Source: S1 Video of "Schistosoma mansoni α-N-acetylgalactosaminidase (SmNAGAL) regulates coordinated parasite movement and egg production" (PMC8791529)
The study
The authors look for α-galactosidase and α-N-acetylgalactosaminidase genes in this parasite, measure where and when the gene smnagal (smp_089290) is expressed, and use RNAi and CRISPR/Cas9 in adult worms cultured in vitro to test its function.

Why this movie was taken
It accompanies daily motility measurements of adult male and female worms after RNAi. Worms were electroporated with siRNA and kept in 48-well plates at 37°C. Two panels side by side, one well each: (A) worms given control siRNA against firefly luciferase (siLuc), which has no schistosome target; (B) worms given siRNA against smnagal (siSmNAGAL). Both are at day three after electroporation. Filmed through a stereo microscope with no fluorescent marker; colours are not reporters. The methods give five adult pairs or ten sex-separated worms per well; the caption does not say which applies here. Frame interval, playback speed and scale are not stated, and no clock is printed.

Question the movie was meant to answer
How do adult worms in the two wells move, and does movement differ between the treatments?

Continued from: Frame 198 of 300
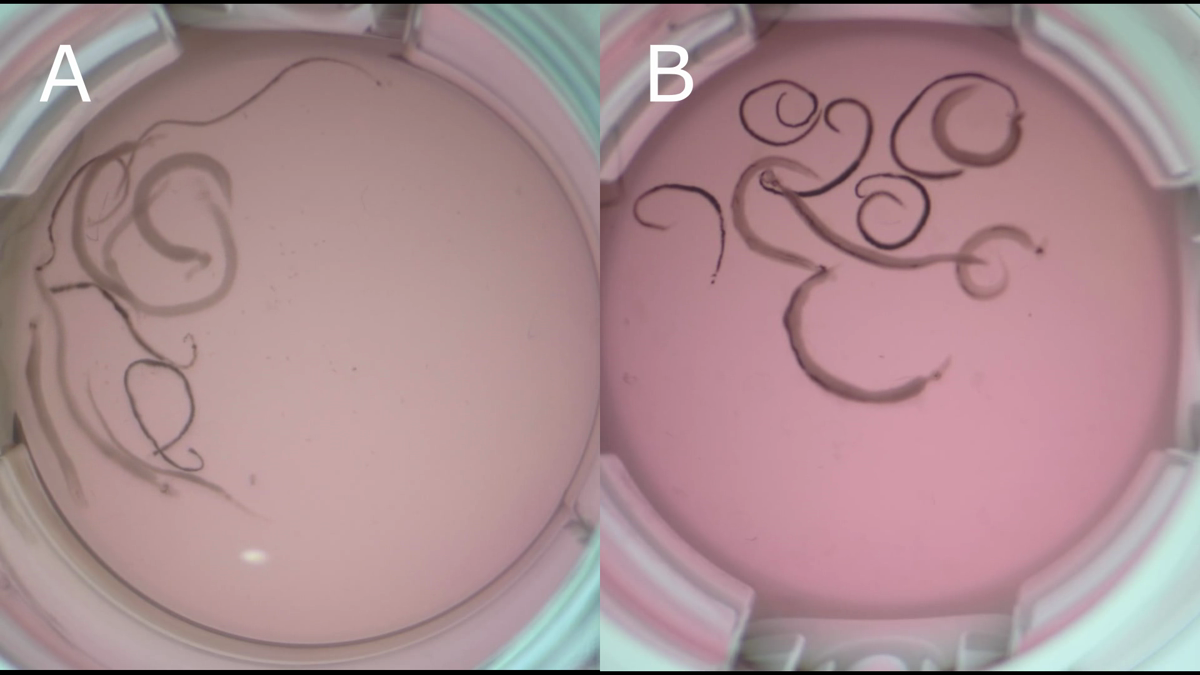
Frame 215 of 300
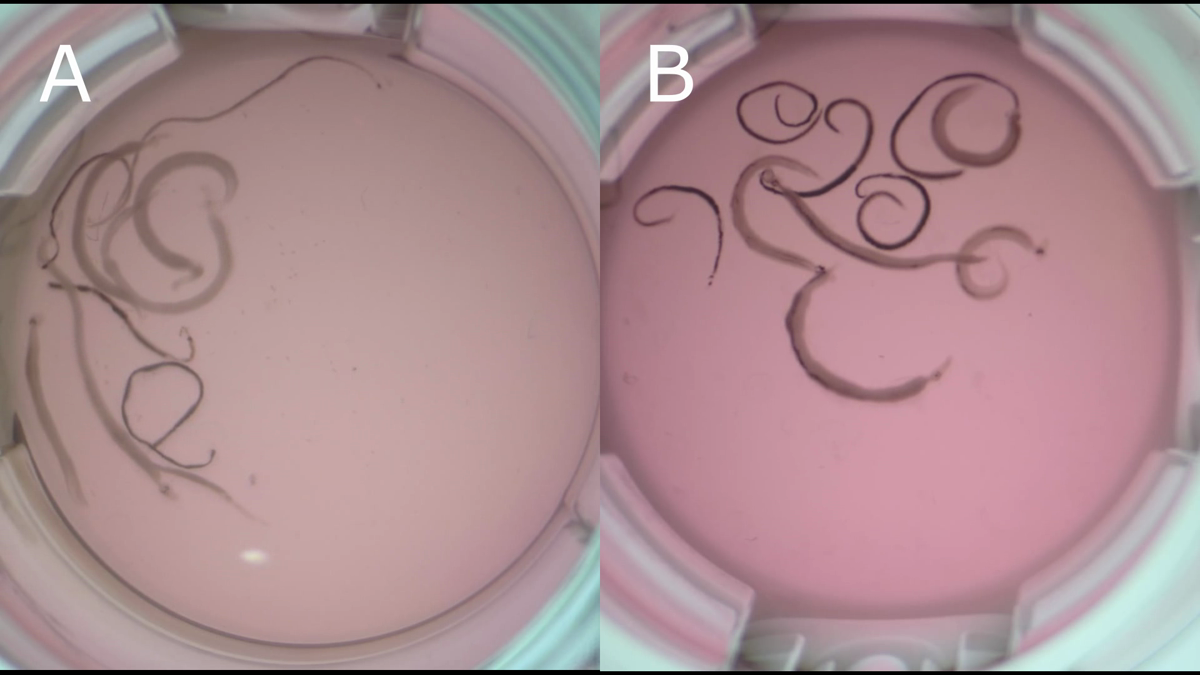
The looped siLuc female extends her free end again, so curling and release continue in the control. Her open hook unfolds steadily until the end reaches outward with only a small upturn at the tip, while her other end withdraws from beyond the crossing and her loop broadens. Longitudinal muscle probably relaxes inside the hook as shortening elsewhere pulls the other end back.

The male beneath her straightens and slides his body inward from the wall, passing across a nearly motionless thin body end until it is hidden; the male makes this movement, not the thin worm. The female with the persistent hook tilts her opposite end, and her neighbour curls her tip near the wall. A gap stays open between two ends in the large male coil, so what I called one coiled male may be two bodies, or two ends of one body, that had overlapped.

In the siSmNAGAL well, the arched female lying apart curls her free end clearly farther inward, one coiled female flattens her outer turn slightly, and the bowing male slows. Active bending therefore persists in females too, though each changes only one stretch of her body and most worms remain nearly still.

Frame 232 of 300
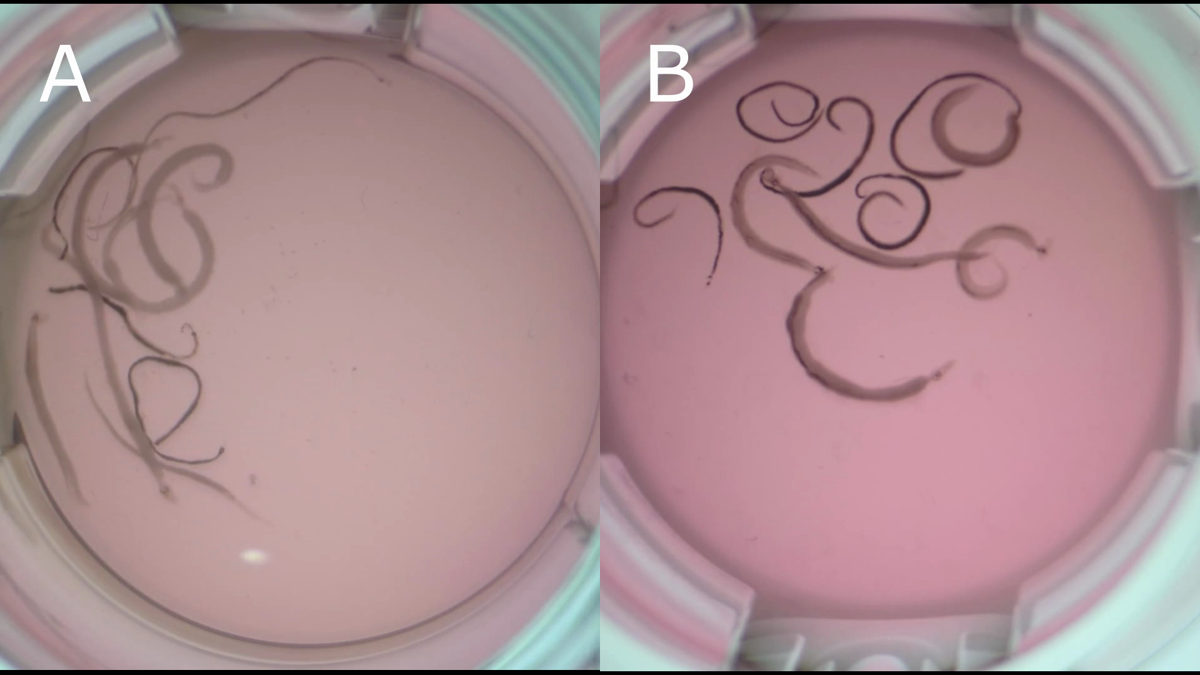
The large siLuc males now make the clearest movement, so control activity is not confined to the thin females. One male progressively folds his free upper end into a rounded hook, while the lower end of the inner curve extends until it crosses the outer one. The outer curve draws inward, narrowing the whole coil. Probably longitudinal muscle shortens inside the hook as circular muscle lengthens the reaching end, though overlap still hides whether one or two males are involved.

The lower male keeps sliding inward until the thin end he had covered is exposed again on his wall side. It reappears where it was before, so he has passed right across a worm that hardly moves; even in the control, not every worm is active. The looped female pulls her rounded loop into a tapering one with sharper corners while her free end stays extended, and the female near the wall shifts her curled tip inward.

In the siSmNAGAL well, the arched female's free end reaches its tightest curl and then holds it. One coiled female opens her innermost turn slightly, and the males nearly stop changing. This fits slow, weak contraction in single stretches of the body, without the control's whole-body reshaping.

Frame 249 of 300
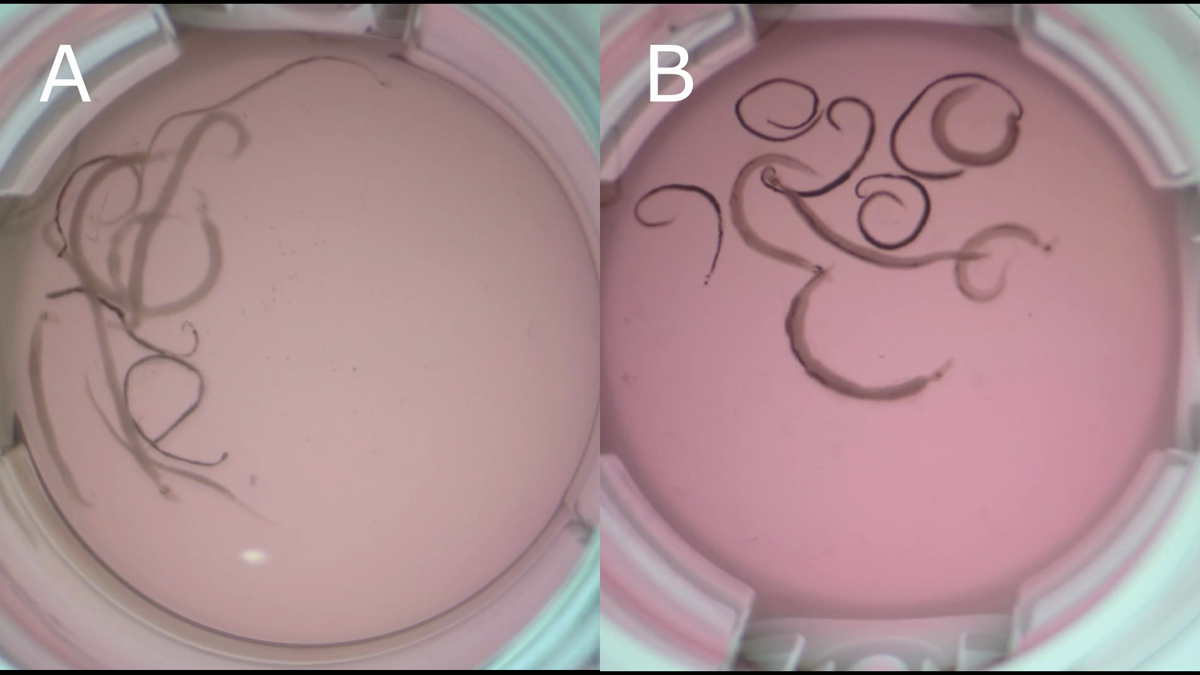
The siLuc male that had just folded his upper end now partly opens that hook and straightens the curve below it, so large males also reverse their bends. His upper end rises steadily, while his lower end sweeps across the neighbouring coil to its other side and projects beyond it. Longitudinal muscle along his concave side probably relaxes as circular muscle lengthens him. Both his ends can now be followed separately from the outer curve, so the "coiled male" of earlier notes is best read as two overlapping males. The second keeps his broad arc, opening it slightly. The looped female rounds her tapered loop again, with her free end still extended.

In the siSmNAGAL well, one coiled female swings her inner end down toward her outer turn, clearly loosening the coil. The arched female begins to open the curl she had built up, so at least one treated worm also releases a bend, only much more slowly than the controls. The male with a small terminal loop starts to open it. These postures are therefore not rigidly locked, but the repeated whole-body reshaping of the controls is still missing.

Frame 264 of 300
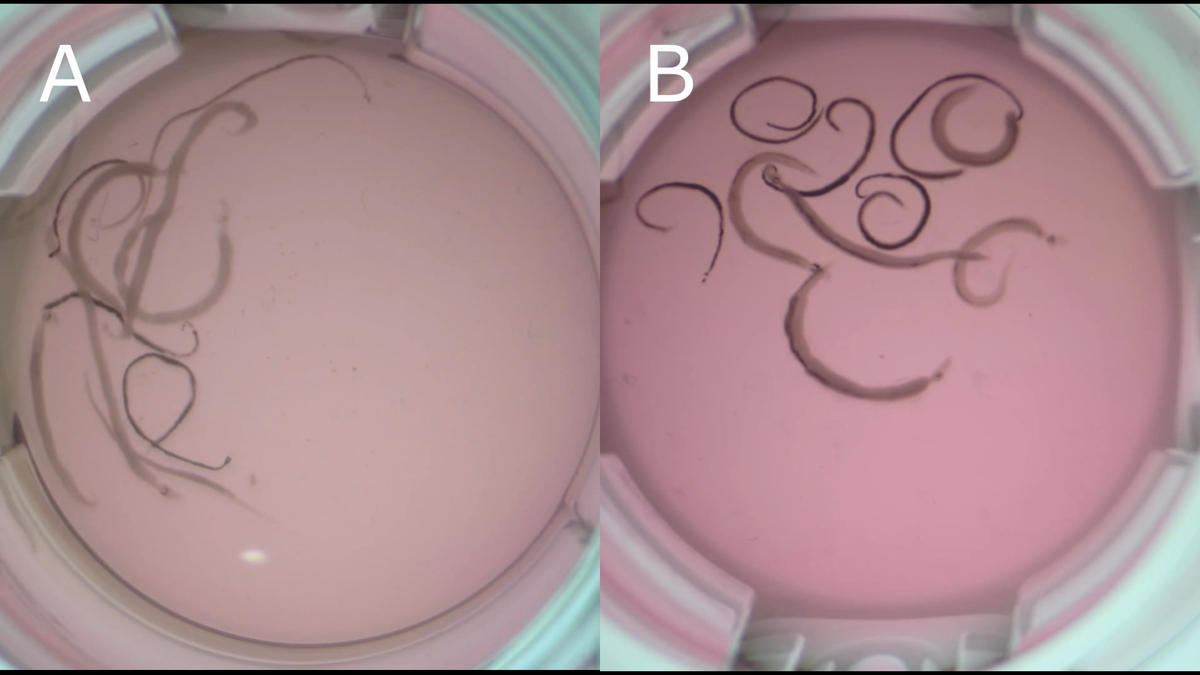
The siLuc males keep opening their curves, and the outlying female reverses her earlier reaching, so control activity still runs in both sexes. The male with the upper hook uncurls it further and extends it outward, mostly in the first half, then bends the tip back in slightly, while his lower end stays close to the females and curls. The free end of the neighbouring broad arc swings steadily outward. Longitudinal muscle along the inner sides probably relaxes, perhaps with circular muscle lengthening the tips. The outlying female, who had been reaching farther, bends her tip down and draws it back. The looped female narrows her loop early and then slows, and the female with the persistent hook lowers her opposite end toward the male along the wall.

The siSmNAGAL worms are now at their most active. The male with the terminal loop lifts and extends his other end while the loop itself lengthens, so both parts of his body take part. One coiled female widens her outer turn as her inner end opens further, though she does not unwind completely. The arched female goes on releasing her curl. Slow shape change thus occurs in several treated worms at once, which argues against death or a fixed contracture in these individuals, although the rest hold their postures.

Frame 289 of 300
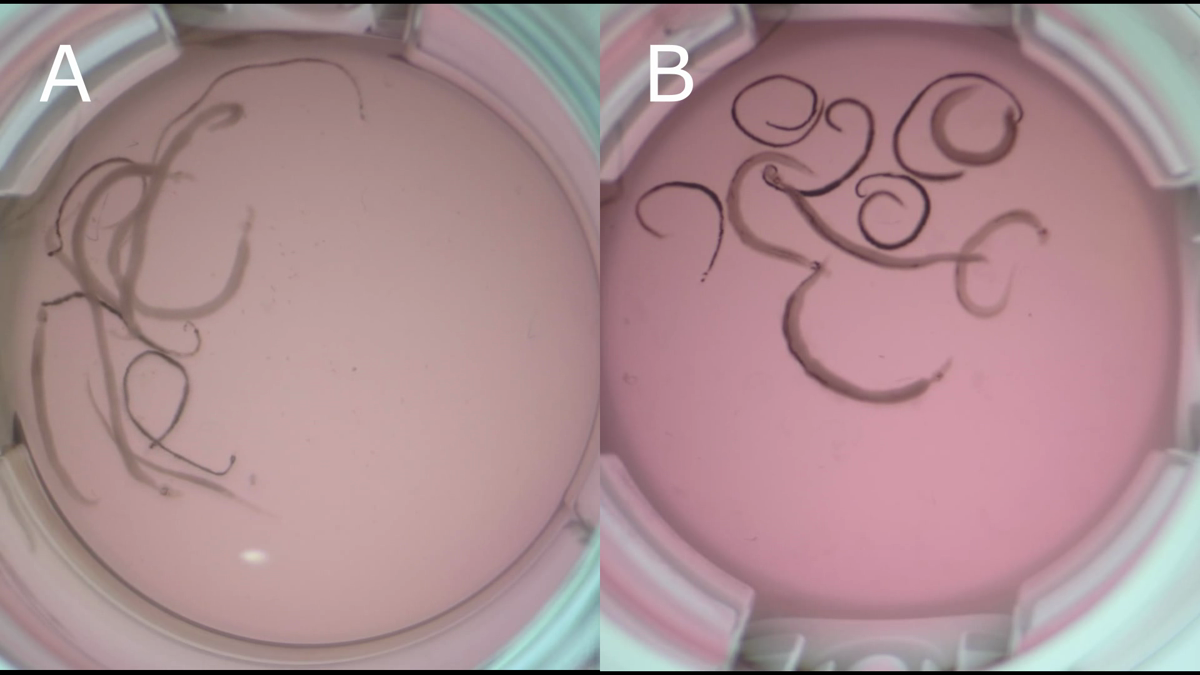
The siLuc males keep reshaping along their whole length and the looped female reverses again, so control activity has not run down near the end of the movie. The male with the upper hook, who had been opening it, now closes it into a narrow fold, bringing the tip back alongside his own body while his straight upper trunk tilts over and his midbody bows. Longitudinal muscle probably shortens along the inner side of the fold and of the bow. The broad-arc male steadily swings his free end farther outward. A third male's end, in the arc nearest the wall, comes to project beyond the body crossing it, through extension, the other's shift, or both. The looped female broadens her loop into a near-triangle, then narrows and rounds it in the last part. The outlying female bends more sharply and keeps lowering her tip.

In the siSmNAGAL well, the male with the terminal loop stretches it into a long, open bend, its far side moving by about his own width, and bends the other end down again after lifting it. He thus makes a slow bend and reversal of his own. The arched female continues to straighten her curl. The remaining coils and C-shapes persist, so what separates the wells is how much, how fast and how often the worms reshape, not movement against none.

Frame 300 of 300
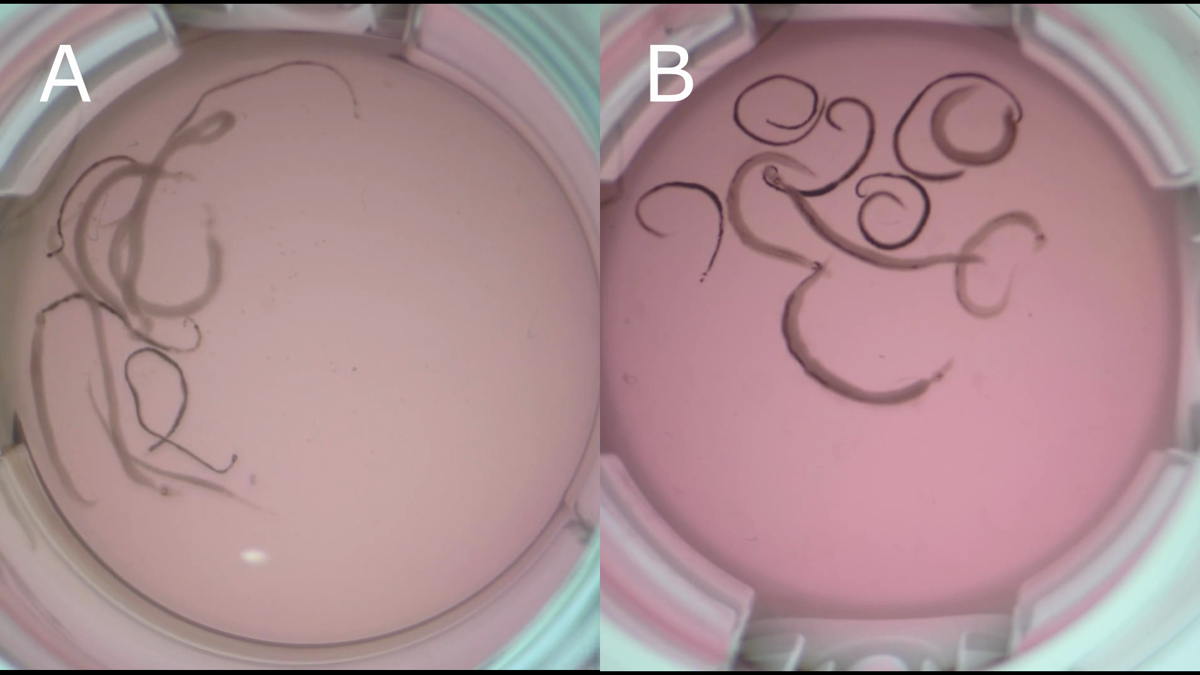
The siLuc worms keep bending and releasing to the end of the movie. The male with the upper hook continues the fold he had begun, closing it progressively into a narrow loop. The broad-arc male, who had been swinging his free end outward, reverses and draws it steadily inward, tightening his curve. Longitudinal muscle probably shortens along the concave side of each bend. A blunt male end pushes past the crossing toward the females, though overlap obscures whose it is. The looped female stretches her rounded loop into a longer, more angular one.

The siSmNAGAL worms hardly change in this short interval beyond a small tip shift in the male with the stretched terminal loop. Over the whole movie they show slow bending of ends and of parts of the trunk, with two worms reversing a bend, but without the controls' quick, repeated reshaping. This fits a need for smnagal in normal motility, but one well per treatment shows neither knockdown nor whether muscle, nerve or general health fails.

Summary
Adult *S. mansoni* move by bending and lengthening a solid body. Circular, longitudinal and oblique muscles lie beneath the syncytial tegument, and nerves set which stretch shortens and which relaxes. Times are frame numbers, because no real interval is known.

The siLuc worms kept cycling through bending and release. One female curled her free end tightly by frame 69, undid it by 89, folded it again by 119, opened it by about 156, refolded it by 181 and extended it by 215. Her loop changed shape throughout. Another female held a terminal hook while swinging her opposite end (frames 144–198), which implies local control. One male hooked his end by 23, opened it by 50, hooked it again by 232, opened it by 257 and closed it into a narrow loop by 300. A second swung his end across the coil (181–198), then outward and back (249–300).

The siSmNAGAL worms stayed recognisable in their starting postures but moved slowly. One male bowed his midbody inward by about a body width (144–232) and then relaxed slightly. An arched female curled her free end (about 115–230) and reopened it by 300. One coil loosened (about 215–264), and one male lifted an end, stretched his terminal loop and bent the end down again (232–300). Contractility was therefore reduced rather than absent.

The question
Movement clearly differs between these two wells. Over 20 frames, roughly half of the outlined worm area typically changes in the control (45–55%, depending on how the outline is drawn), against 12–15% in the siSmNAGAL well. The control figure covers overlapping, partly blurred worms, so the contrast is approximate. Control worms of both sexes repeatedly reshape and reverse their bends (frames 69–119, 161–215 and 232–300), whereas treated worms make few, slow changes, and only a couple clearly reverse. The movie answers the descriptive question, but supports only partly the idea that normal movement needs smnagal. It shows one well per treatment at one time point, with no measure of knockdown, viability or rescue. It also cannot tell muscle failure from weak nerve drive or general decline, and without a time scale it gives no real speeds.

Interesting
1. Treated worms still bend both trunk and ends, and at least two undo a bend: the arched female (115–300) and the male with the terminal loop (232–300). I am confident of these movements. Slow, infrequent bending could mean weak excitatory drive rather than locked muscle, but that is a guess. In other work serotonin excites schistosome muscle, and RNAi of one of its receptors left adults hypoactive (PMC3894222), while acetylcholine relaxes them (PMC4055736). Adding serotonin, or stimulating directly with electric pulses, while tracking each worm could separate failing drive from failing muscle.

2. A coiled siSmNAGAL female loosens slowly without fully unwinding (215–264). Her coil may be held by muscle tone that can fade, rather than locked. I am sure of the loosening, but unsure whether it is active. Praziquantel-contracted and relaxant-treated worms, with muscle calcium imaging, would give comparisons.

3. The five females seen in the siSmNAGAL well lie outside males, and several controls also appear unpaired, though overlap hides some. Culture or electroporation may disrupt pairing, with knockdown possibly adding to it; this is a guess, since starting pairing is unknown. Counting pairs daily in untreated, mock-electroporated, siLuc and siSmNAGAL wells would test it.

